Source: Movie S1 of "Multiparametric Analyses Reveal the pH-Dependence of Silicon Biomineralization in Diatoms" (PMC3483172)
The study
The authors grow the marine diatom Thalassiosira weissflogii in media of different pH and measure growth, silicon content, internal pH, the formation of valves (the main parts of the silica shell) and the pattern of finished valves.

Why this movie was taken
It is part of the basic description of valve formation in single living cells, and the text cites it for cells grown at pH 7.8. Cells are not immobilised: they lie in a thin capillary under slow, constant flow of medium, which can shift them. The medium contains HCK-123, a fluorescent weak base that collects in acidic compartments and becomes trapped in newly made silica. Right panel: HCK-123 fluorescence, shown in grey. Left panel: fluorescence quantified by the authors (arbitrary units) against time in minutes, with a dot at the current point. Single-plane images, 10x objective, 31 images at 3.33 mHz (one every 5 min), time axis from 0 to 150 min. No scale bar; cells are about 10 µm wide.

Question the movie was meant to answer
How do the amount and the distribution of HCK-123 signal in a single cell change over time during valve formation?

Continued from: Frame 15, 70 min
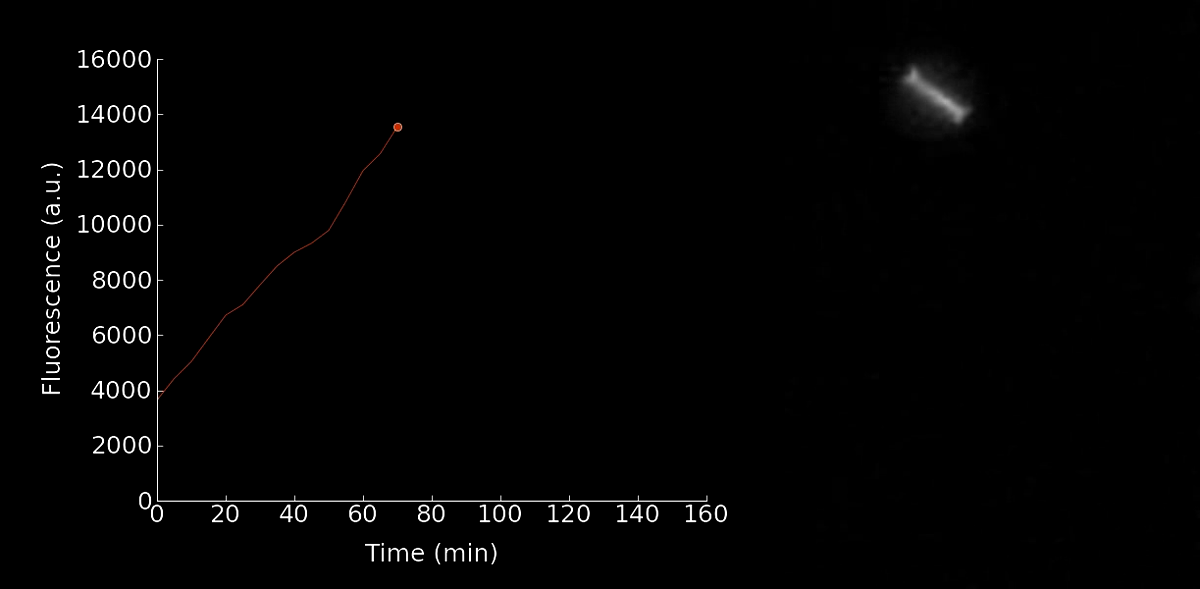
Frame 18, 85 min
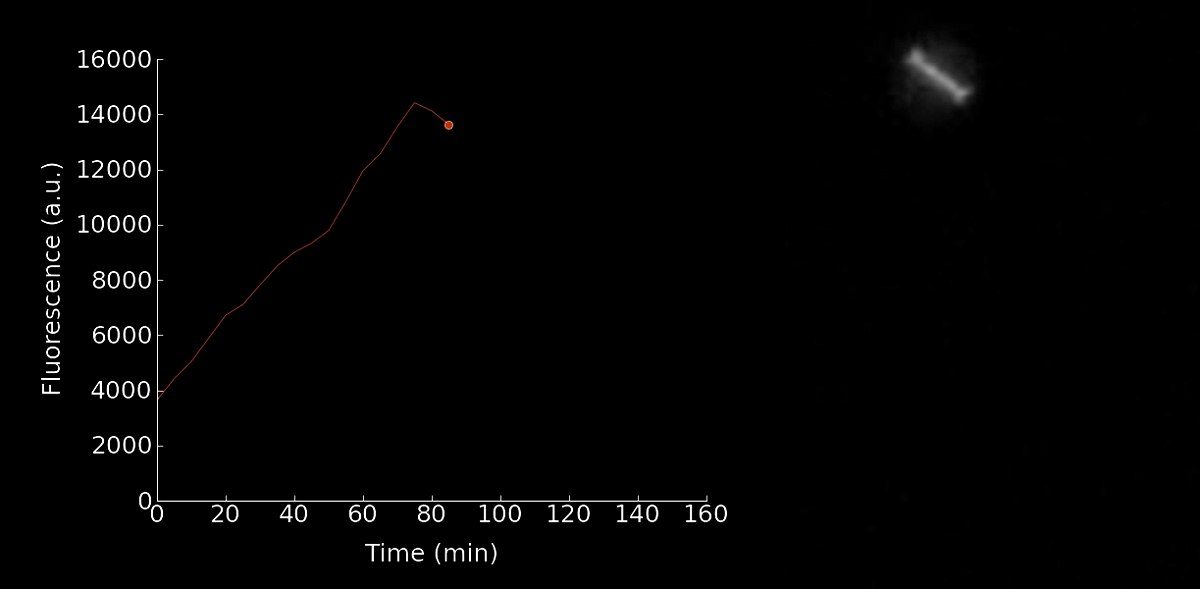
The cell has probably reached the end of the main deposition phase, because the new valves have stopped gaining dye. HCK-123 signal rises once more, from about 13,500 to a peak near 14,400 units at 75 min, then falls through 14,100 to 13,600, its first reversal. The valves level off before that peak: signal in the band stays within about 3% from 70 to 85 min. Most of the last rise and of the first fall lies in the dim signal over the daughters' bodies, which swells by nearly a quarter at 75 to 80 min and then largely subsides.

Dye locked in silica should stay there, so the first 5% loss is more likely unbound dye leaving other acidic compartments, or out-of-focus haze coming and going. The band is as thin as before, so a large focus change is unlikely. Photobleaching alone should have dimmed the valves and the cell bodies alike.

The valves keep their length and forked ends, while the face no longer outshines the margin. The shaped silica therefore persists, but a further fall or plateau is needed to support completion.

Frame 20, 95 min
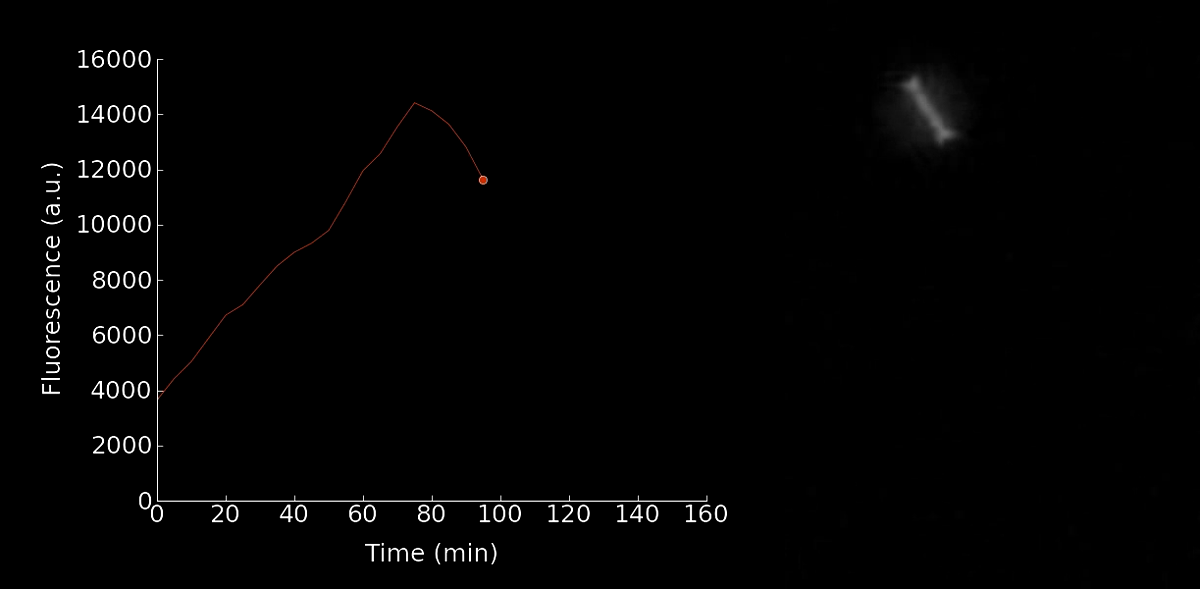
The new valves are now losing HCK-123 signal at an increasing rate, which strengthens the view that main deposition has ended. Signal falls from about 13,600 through 12,800 to 11,600 units, roughly 20% below the 75 min peak, with successive losses since then of about 300, 500, 800 and 1,200.

This weakens steady photobleaching as the main cause: bleaching fast enough to remove 9% in 5 min should also have bent the nearly straight rise. Defocus also explains less, because the forked ends stay distinct while the whole band dims. Probably dye held by acidity is escaping as the deposition vesicles neutralise or open to the medium at exocytosis, although neither event is visible.

The valve face dims at least as much as the margin, while the dim flanking signal shows no matching loss. The persistent band, still far brighter than at the start, probably marks silica-trapped dye. A plateau would indicate how much is firmly bound.

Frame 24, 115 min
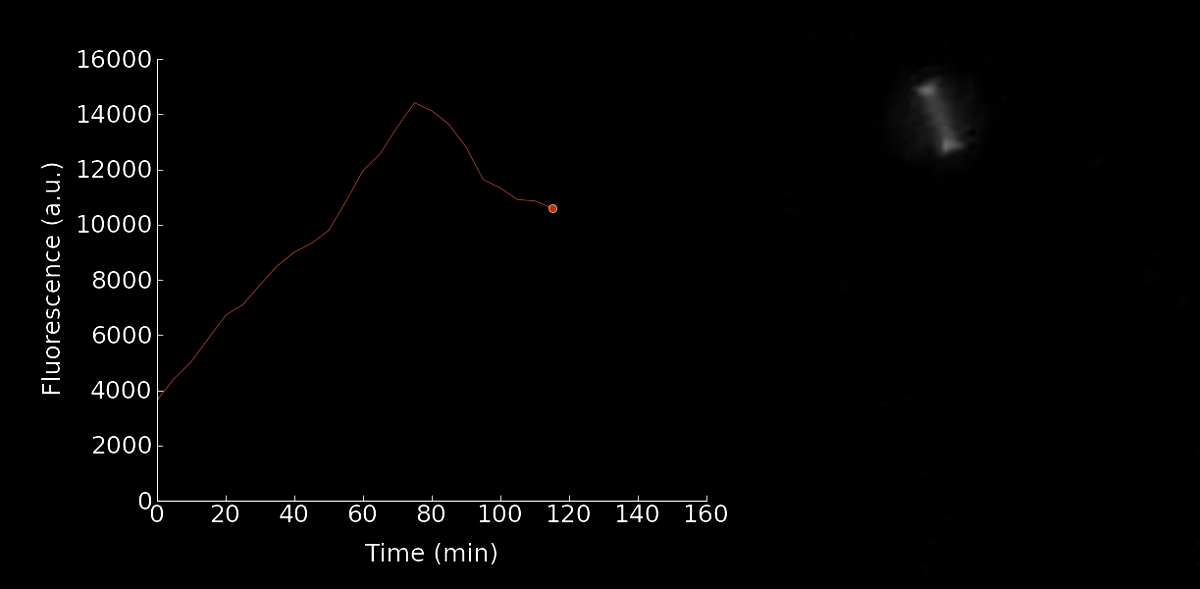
The valves have passed the rapid phase of dye loss and now keep most of their HCK-123. Signal falls only from about 11,600 to 10,600 units in 20 min, roughly 250 per step against 1,200 just before 95 min, so the accelerating loss did not continue. This fits a limited pool of loosely held dye that has largely escaped, leaving dye trapped in silica: the cell retains nearly three-quarters of its peak and almost three times its starting signal. The remaining slow decline, about 2% per step, could be residual leakage, photobleaching or focus drift, so this is not yet a firm plateau.

The valve face has become dimmer and broader while both ends stay bright and widely flared, leaving the margin dominant. Sister valves beginning to separate as the daughters move apart could spread the face signal this way. However, no gap is visible, and a disc tilting about its long axis would also broaden without changing length.

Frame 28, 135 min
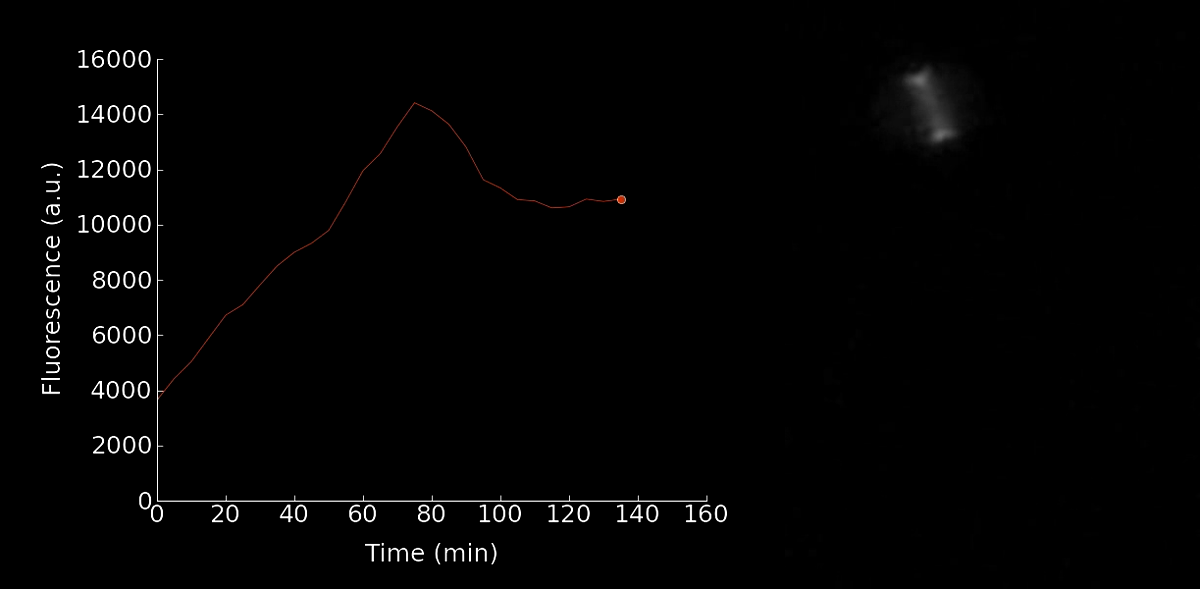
The new valves now hold a nearly stable amount of HCK-123, the plateau that was missing at 115 min. Signal stays at about 10,600 to 10,900 units, near 10,900 at 135 min, and the small ups and downs are within what drift and focus could cause. Dye locked into finished silica would behave this way once the loosely held pool had escaped. About two-thirds of the signal gained by 75 min remains, so up to a third may have been held only by acidity, if the starting background has not changed and the dye's brightness does not itself depend on acidity. The plateau also argues against photobleaching as the main cause of the earlier loss, because continued imaging should have kept dimming the valves, unless slow new deposition offsets it.

The margin still outshines the face, and the forked ends and band length persist. The face narrows slightly at 120 min but is broader again by 135 min, roughly one and a half times its width before the dye loss, and the forks at both ends have spread too. Tilting a rigid pair of discs should broaden the face more than its ends, so gradual parting of the sister valves is now at least as likely as tilt. No gap between daughters is visible, so this stays open.

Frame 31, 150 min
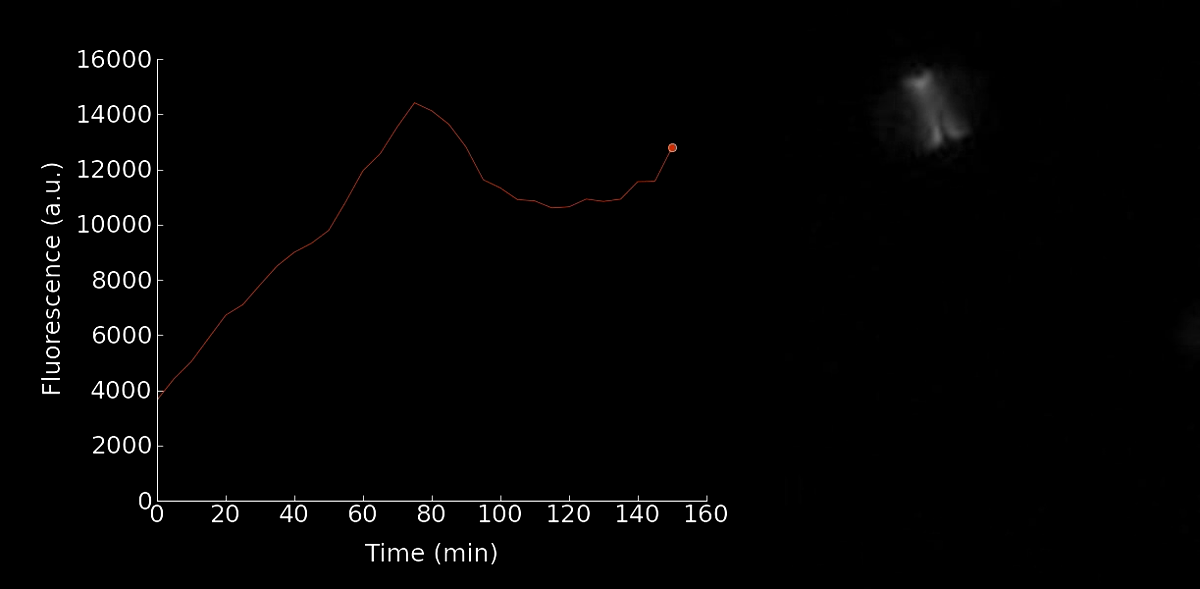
The two daughter cells are beginning to separate, each carrying its own new valve. The band stays single through 145 min, then by 150 min a dark, V-shaped gap opens from one end to near mid-length, while the other end remains joined. This strongly confirms back-to-back sister valves. Each arm keeps bright silica-associated signal and one curves outward at its tip, as opposed mantles should. The wedge suggests that the daughters are hinging apart, perhaps pushed by turgor or pulled by flow. A second dividing cell filmed in the same study opens similarly: its band broadens for some 15 to 20 min while a waist forms between the daughters, which then swing apart. Diatom daughters usually part after valve exocytosis, so this supports finished valves, though exocytosis itself is unseen.

HCK-123 signal rises from about 10,900 to 11,500 units, pauses, then jumps to 12,800 as the gap appears. Most of that jump lies outside the original band, in the splayed arms and the dim daughter bodies, so it need not mean thicker valves. Reorientation could explain it, whereas sharper focus is unlikely because the band is no crisper. New dye uptake also remains possible: in T. pseudonana the first girdle-band vesicles form as a ring near the new valve's edge some 40 to 100 min after valve signal peaks [PMC5525289]. No such ring is resolved here.

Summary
A dividing diatom builds one new valve for each daughter inside acidic silica deposition vesicles beneath the division plane. HCK-123 reports both acidity and dye trapped in new silica. At 0 min this cell showed only dim, diffuse signal, near 3,600 units. By 5 min a faint band crossed much of its width. The band kept almost the same length while signal climbed, with brief slower stretches, so the sheet was probably thickening or filling after it had spread; dim signal over the cell body rose too. Forked ends from about 40 to 50 min suggested sister valves back to back, with mantles facing opposite ways. Band signal levelled off from 70 to 85 min; the total peaked near 14,400 at 75 min as the dim body signal briefly swelled. The band then lost signal, fastest at 90 to 95 min, and the total levelled near 10,600 to 10,900 from about 105 to 135 min. Probably loosely held dye escaped as vesicles lost acidity or opened, leaving dye bound in silica. The band broadened from about 100 min, and at 150 min a wedge-shaped gap showed the two valves parting, with signal at 12,800.

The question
The movie answers this clearly for the visible pattern in one cell, but only partly for silica. HCK-123 signal rises about fourfold in 75 min, falls by about a quarter over 40 min, stays level, then rises again. Its distribution changes from diffuse (0 min) to a thin band across the cell (5 to 35 min), to a bright band with forked ends (from 40 min) whose face is as bright as or brighter than the margin until about 85 min, to a broader band with a dominant margin (from 100 min), and to two arms joined at one end (150 min). The trace sums the whole cell and cannot separate bound dye from dye held by acidity: some of the early rise, the 75 min peak and much of the last jump lie outside the band. Drift, tilt, illumination and single-plane focus also affect readings, so the 75 min peak need not mark completed silica. One cell cannot show how typical this timing is, although a second cell in the same study also parted by hinging, roughly 150 min after its band appeared.

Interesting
1. Dye is lost from the valves after 85 min while they persist. A pool held by acidity, up to about a third of the gain, may escape at neutralisation or exocytosis. In T. pseudonana another acidity- and silica-reporting dye, PDMPO, rises for about 70 min and drops suddenly at valve exocytosis, through loss of free dye or a pH effect on its brightness [PMC5525289]. Moderately sure; here the loss is slower, and exocytosis is unseen. Test: collapse pH gradients with ammonium chloride before and after the peak, and image membrane release with a plasma-membrane dye.

2. Valve diameter seems set by 5 min, and the margin outshines the face after dye loss. The vesicle may spread early and thicken afterwards, with extra silica or more firmly held dye at the rim. Fairly sure of the constant length, less of the rim's cause, because parting and tilt spread the face signal. Test: confocal stacks from before 0 min, matched with electron microscopy of valves stopped at set times.

3. Daughters open from one side about 75 min after peak signal, as signal rises. Separation may be hinged and prepared by gradual parting, and new girdle bands may be taking up dye. Sure of the gap, fairly sure of the hinge, unsure of the causes. Test: image immobilised cells without flow, in three dimensions, for longer.

